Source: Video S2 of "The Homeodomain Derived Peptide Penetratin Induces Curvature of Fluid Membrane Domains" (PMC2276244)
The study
The authors add Penetratin, a basic peptide derived from the DNA-binding domain of the Antennapedia homeoprotein, to artificial lipid membranes with no cells or proteins of their own. They compare liquid disordered (non-raft) with liquid ordered (raft-like) membranes, with or without 10% negatively charged lipid, to test how lipid composition affects the peptide's interaction with membranes.

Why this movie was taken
It shows the liquid disordered, charged case. The objects are giant unilamellar vesicles (GUV) of egg yolk PC/PG (9/1), made by electroformation; GUV in these preparations were 10 to 100 µm across. The peptide carries a fluorescent cargo, carboxyfluorescein (CF-Penetratin), so brightness reports where the peptide is; the lipid itself is not described as labelled. Single greyscale fluorescence panel, with one vesicle mostly in view and parts of neighbours. Peptide was added near the electrodes holding the GUV, normally at 25°C. Frame interval, time since peptide addition and scale are not given.

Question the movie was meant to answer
Where does the fluorescent peptide appear on or in a fluid vesicle, and does the vesicle membrane change shape in its presence?

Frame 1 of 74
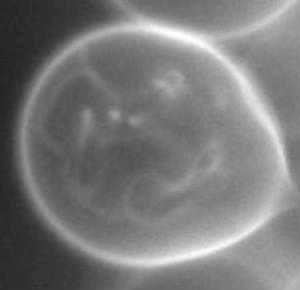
This vesicle is a closed, fluid bilayer of egg PC with 10% anionic PG, with no proteins, cytoskeleton or energy supply, so any binding or bending must come from peptide, lipid and membrane tension. Penetratin is rich in arginine and lysine. It is expected to be drawn electrostatically to PG headgroups, and its aromatic residues can then insert shallowly among the lipids. The experiment asks whether this is enough to carry the peptide inward or reshape the membrane.

CF-Penetratin has already bound when the movie opens: the whole vesicle contour is bright, while the open solution on the side away from the neighbours is dark. The membrane is brightest along the flanks facing other vesicles, probably because two peptide-coated bilayers overlap or adhere there, and it is drawn to a point at one contact.

Peptide also marks thin, curved threads, a loop, a small clump and compact spots within the outline. One thread already meets the rim and branches just inside it, as a tubule continuous with the outer bilayer would. In other work, Penetratin grew inward tubes in vesicles of this composition [PMC1790702], but freshly electroformed vesicles richer in PG can carry inward tubes without peptide [PMC6081385], so one frame cannot say what made these. The diffuse interior glow may be out-of-focus membrane, so it does not prove free peptide in the lumen.

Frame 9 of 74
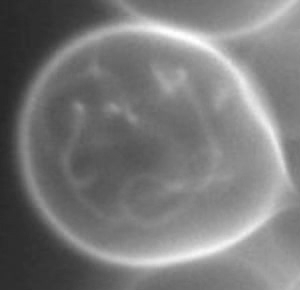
The peptide-marked structures inside this vesicle behave as soft, flexible filaments, which fits narrow lipid tubules bending in the lumen. With no motors or cytoskeleton, thermal motion or weak flow probably drives them.

The short streak on the side away from the neighbours becomes traceable as a long S-shaped thread with a hooked end, its bright tip staying nearly in place while the rest bends. Another long thread becomes visible between the clump and the lower tangle. The two compact spots smear and link into one short, kinked segment, so they are probably parts of one filament crossing the focal plane, which supports the earlier end-on reading.

These changes do not prove growth: tubules swinging into focus would also seem to lengthen, and the rim softens slightly late in the interval, so focus has shifted a little. The outer contour and its pointed contact hold their shape, so any remodelling here is internal, and whether the peptide made these filaments remains open.

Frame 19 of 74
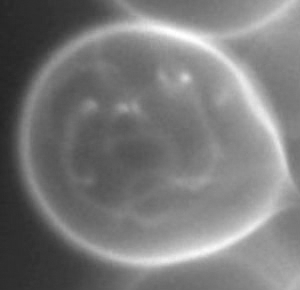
The internal filaments keep bending and reorienting with no clear net growth, as expected of fluid tubules too thin to resist thermal bending. The short kinked segment arches, flattens into a bar, then resolves into two spots again, strengthening the view that it is one filament tilting through the focal plane. The S-shaped thread relaxes into a C, and the long thread from the clump now curves smoothly into a short bright foot. One arm of the V-shaped clump shrinks to a compact bright spot, more likely a tubule turning end-on or coiling than new peptide binding.

The faint thread between the vesicle rim and the branched strand persists through the interval, although it blurs at the end, and one branch runs down toward the kinked segment. A link that survives so much motion of its neighbours hints that some filaments are continuous with the outer membrane, as inward tubules would be, though overlap in projection could mimic it. The outer contour holds, so these frames show motion of existing structures rather than their formation.

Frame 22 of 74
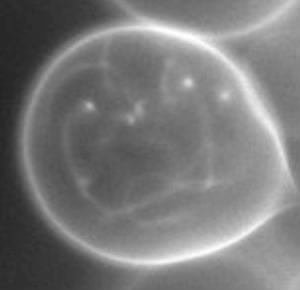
The internal filaments now look more like a connected tubule system than separate threads. The thread from the vesicle rim stays traceable in every frame and meets a curved strand following the rim. This strengthens the case that some tubules are continuous with the outer bilayer, though projection overlap is still possible. The lower end of the C-shaped thread, which I had read as its tip, now seems to be a bright point along a longer filament that bends toward the foot of the long thread.

The rim also sharpens, so better focus probably reveals much of this, and it is not evidence of growth. The haze near the neighbour-facing flank likewise condenses into a compact spot, perhaps an end-on tubule or a small membrane bulb.

Real motion continues: the paired-spot segment swings from level to oblique, and the arc beside the brightest spot opens into a loop, then straightens, as flexible tubules would. The outer contour holds its shape.

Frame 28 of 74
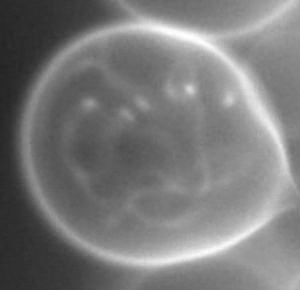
The internal tubules keep bending, probably thermally, and several now look like folds of longer filaments passing through the focal plane. The short segment splits into two spots with a dark gap, each stretching parallel to the other and across the line between them. That weakens my reading of one short tilting filament: two neighbouring tubules, or two limbs of one hairpin, fit better. The upper spot lies in line with the thread descending from the strand near the rim, so it may be part of that tubule.

Beside the brightest spot, the arc tightens into a small U joined to it, then partly separates, supporting a folded tubule there. Lower in the vesicle, the strand running to the long thread's foot bows upward and, with the strand below, encloses a lens-shaped loop. A fainter, blurred loop also shows beside that foot, on the side toward the pointed contact, probably another tubule mostly above or below the focal plane.

The rim broadens as focus shifts, so the fading of the rim-linked thread and bright points does not show retraction or peptide loss. The outer contour holds, and no new tubule is seen forming.

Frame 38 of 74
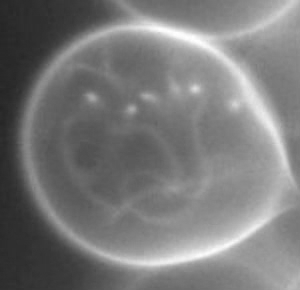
The tubules keep flexing without visible growth, and more of them now trace as long, continuous filaments. The C-shaped thread runs down to an X-shaped junction and seems to pass through it into the lower limb of the lens-shaped loop. This suggests that two filaments cross here, though a true branch is possible. A faint arch across the middle of the lumen sharpens gradually, probably a tubule already present drifting into focus.

The paired spots stay separate and change shape independently: the lower one rounds up, briefly tilts, then rounds again, while the upper one ends nearly level. This further weakens the single-segment reading and favours two tubules or limbs steeply crossing the focal plane.

The loop beside the brightest spot opens and then collapses to a short stub, while the long thread's angular foot relaxes into a rounded hook. The thread from the rim reappears and meets the inner strand, again supporting continuity with the outer bilayer, whose contour holds.

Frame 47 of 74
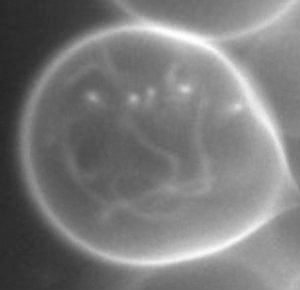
The internal tubules keep remodelling by bending alone, as expected of thin, fluid tubes driven by thermal motion or weak flow in a viscous lumen. The long arch across the middle straightens gradually into a diagonal, then buckles into a shallow S with an elbow near the lower strand. The bright spots stay close to their places, shifting no faster than the arch does, while their outlines turn from one frame to the next. That fits steep parts of long tubules changing tilt as they cross the focal plane better than short free pieces, which should drift more.

The paired spots draw closer and come almost level, while the upper one swings from level to upright. The arch's upper end fades just below them, so they could be its steep continuation, though no link is resolved. The stub beside the brightest spot extends again into a small hook, and the spot near the neighbour-facing flank stretches into a streak toward the rim before compacting, which fits a tilting tubule close to that membrane.

The rim thread sharpens and again leads inward. The outer contour holds, and no tubule is seen forming.

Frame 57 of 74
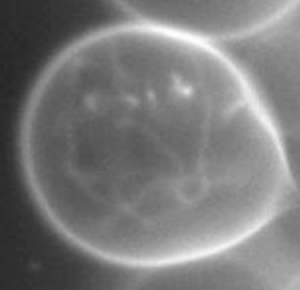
The tubules keep bending without visible net growth, and one near the neighbour-facing flank gives further evidence of attachment to the outer bilayer. Its compact spot stretches into a streak that reaches the rim, shortens again, then extends inward from the rim as a short stalk. This quick reversal fits a short, rim-anchored tubule tilting in and out of the focal plane better than steady elongation, although overlap in projection is still possible.

The long thread's rounded hook deepens into a U, and by frame 51 the diagonal filament and lower strand crossing its mouth make it look like a small ring, which persists to frame 57. One tubule may be folding back on itself there, or several may cross; fluid bilayer tubes can curl this tightly without a scaffold. The thread from the rim runs down to one of the paired spots, and the diagonal's upper end comes up just beneath it, so all three could be one tubule. Beside the brightest spot, the hook opens into an L, then draws into a short oblique bar.

Some long threads fade late as focus softens, so peptide loss need not be involved. The outer contour holds.

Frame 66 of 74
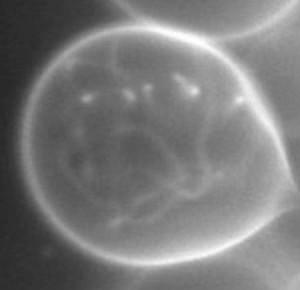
The internal tubules keep refolding by bending, still with no visible net growth. The small ring at the long thread's foot opens into a U, then looks closed again more than once as strands pass across its mouth, so it is more likely a fold plus a crossing seen in projection than a true closed ring. The two lower strands draw into a narrow, nearly parallel loop. Their crossing at its far end shortens to a bright kinked piece, probably a tubule tilting or folding there.

The stalk on the neighbour-facing flank shortens, becomes a compact bright spot beside the rim at frame 63, and by frame 66 touches the rim again. That fits a short anchored tubule turning end-on and back, since no spot is seen leaving the membrane.

The mid-lumen diagonal gradually bows back into an arch that now passes beneath the paired spots, weakening my suggestion that it rises into them. One of the pair instead shows a faint tail, as a steep tubule would.

The C-shaped thread breaks into faint patches, probably by leaving focus. The rim-linked thread persists, and the outer contour holds.

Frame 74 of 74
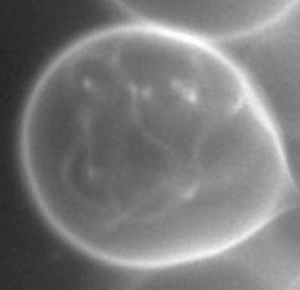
The tubules refold once more, and the mid-lumen filament now appears to join the rim-linked system. Its arch straightens into a diagonal, and at the end its upper part rises into one of the paired spots, the same spot that the thread from the rim leads down to. This revives the link I discounted at frame 66: rim thread, spot and diagonal may be one long inward tubule, although overlap could still mimic it.

The paired spots stretch side by side, touch at their bases, then separate, so two tubules or a hairpin remain possible. The flank tubule re-extends from the rim as a stalk, supporting anchorage. The C-shaped thread returns in altered form, as an upper limb and an outer arc around a bright spot, so its fading was probably a focus effect. The narrow lower loop closes almost to a single line, while the long thread's foot collapses to a bright spot, probably a fold or end-on turn.

The outer contour holds to the end. Peptide clearly marks membrane and internal tubules, but the movie never shows one forming. Penetratin grew such tubes in other work on this composition [PMC1790702]; here, peptide-driven inward bending remains an inference.

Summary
This vesicle is a fluid egg PC/PG bilayer without proteins or an energy supply, so only peptide binding, lipid mechanics, tension, thermal motion and flow can act on it. Cationic Penetratin is expected to bind anionic PG and insert shallowly. No clock is given, so times are frame numbers.

At frame 1, CF-Penetratin already marks the outer membrane, threads and spots inside, and one thread that meets the rim. By frame 9 the threads are clearly flexible, as narrow lipid tubules would be. From frames 19 to 74 they bend, fold, cross and tilt through focus: the long thread's foot goes from hook (38) to a U that crossing strands often make look like a ring (51 to about 70), to bright spot (74). A tubule on the neighbour-facing flank switches between compact spot (38, 63) and rim-attached stalk (57, 74). The rim thread stays traceable, though sometimes faint, throughout, while its meeting point shifts about 15° around the contour; its root may glide in the fluid bilayer, or the vesicle may turn. The outer contour barely changes: its fitted radius shows no trend beyond 2% scatter, and the pointed contact stays. Traced filament length and membrane brightness also show no clear trend, so binding looks near steady and most apparent lengthening or loss fits bending and focus shifts. No tubule is seen forming.

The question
The movie answers this partly. Location is clear at the level of structures: CF-Penetratin lies on the vesicle membrane and on filaments within its outline in every frame. Whether free peptide is in the lumen is unresolved, because the diffuse glow may be out-of-focus membrane.

For shape, the membrane system very probably includes inward tubules. The flank stalk at frames 57 and 74 and the persistent rim thread support continuity with the outer bilayer, although overlap could mimic it. Peptide-induced tubulation is not shown here: tubules are present at frame 1, with no view before peptide and no control vesicle. Earlier work makes it likely: Penetratin grew mobile inward tubes in PC/PG (9/1) vesicles, while substance P left their shape unchanged for 6 hours [PMC1790702]. However, fresh electroformed vesicles with 20% PG can carry inward tubes without peptide [PMC6081385].

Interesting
1. Filaments are resolved inside, while the outer contour stays smooth. Insertion into the outer leaflet alone would tend to bend it outward, so another effect may favour inward curvature. One proposal is that peptide gathers lipid and compresses the outer leaflet [PMC1790702]; PG enriched in the outer leaflet by electroformation is a peptide-free alternative [PMC6081385]. Moderately sure of the asymmetry, unsure of the cause. Test: image labelled lipid before and after adding unlabelled peptide, varying PG, peptide dose and storage time, which removes the electroformation asymmetry.

2. The tubules persist throughout without visible retraction, suggesting low tension or a curvature preference that stabilises them. Fairly sure of persistence, unsure why. Test: raise tension by micropipette aspiration and see whether tubules retract; bleach one and watch recovery from the rim to check continuity.

3. Peptide signal is strongest along neighbour-facing flanks, and one contact stays pointed. Penetratin might bridge anionic bilayers, as proposed from vesicle adhesion [PMC1790702]. In Video S1, two peptide-coated vesicles share a broad, flattened contact at least 1.5 times as bright as the free rim, but two overlapping coated bilayers alone could give that. A lipid tether could explain the point. Low confidence. Test: bring isolated vesicles together with and without peptide, and measure contact area and membrane signal by confocal microscopy, without saturation.

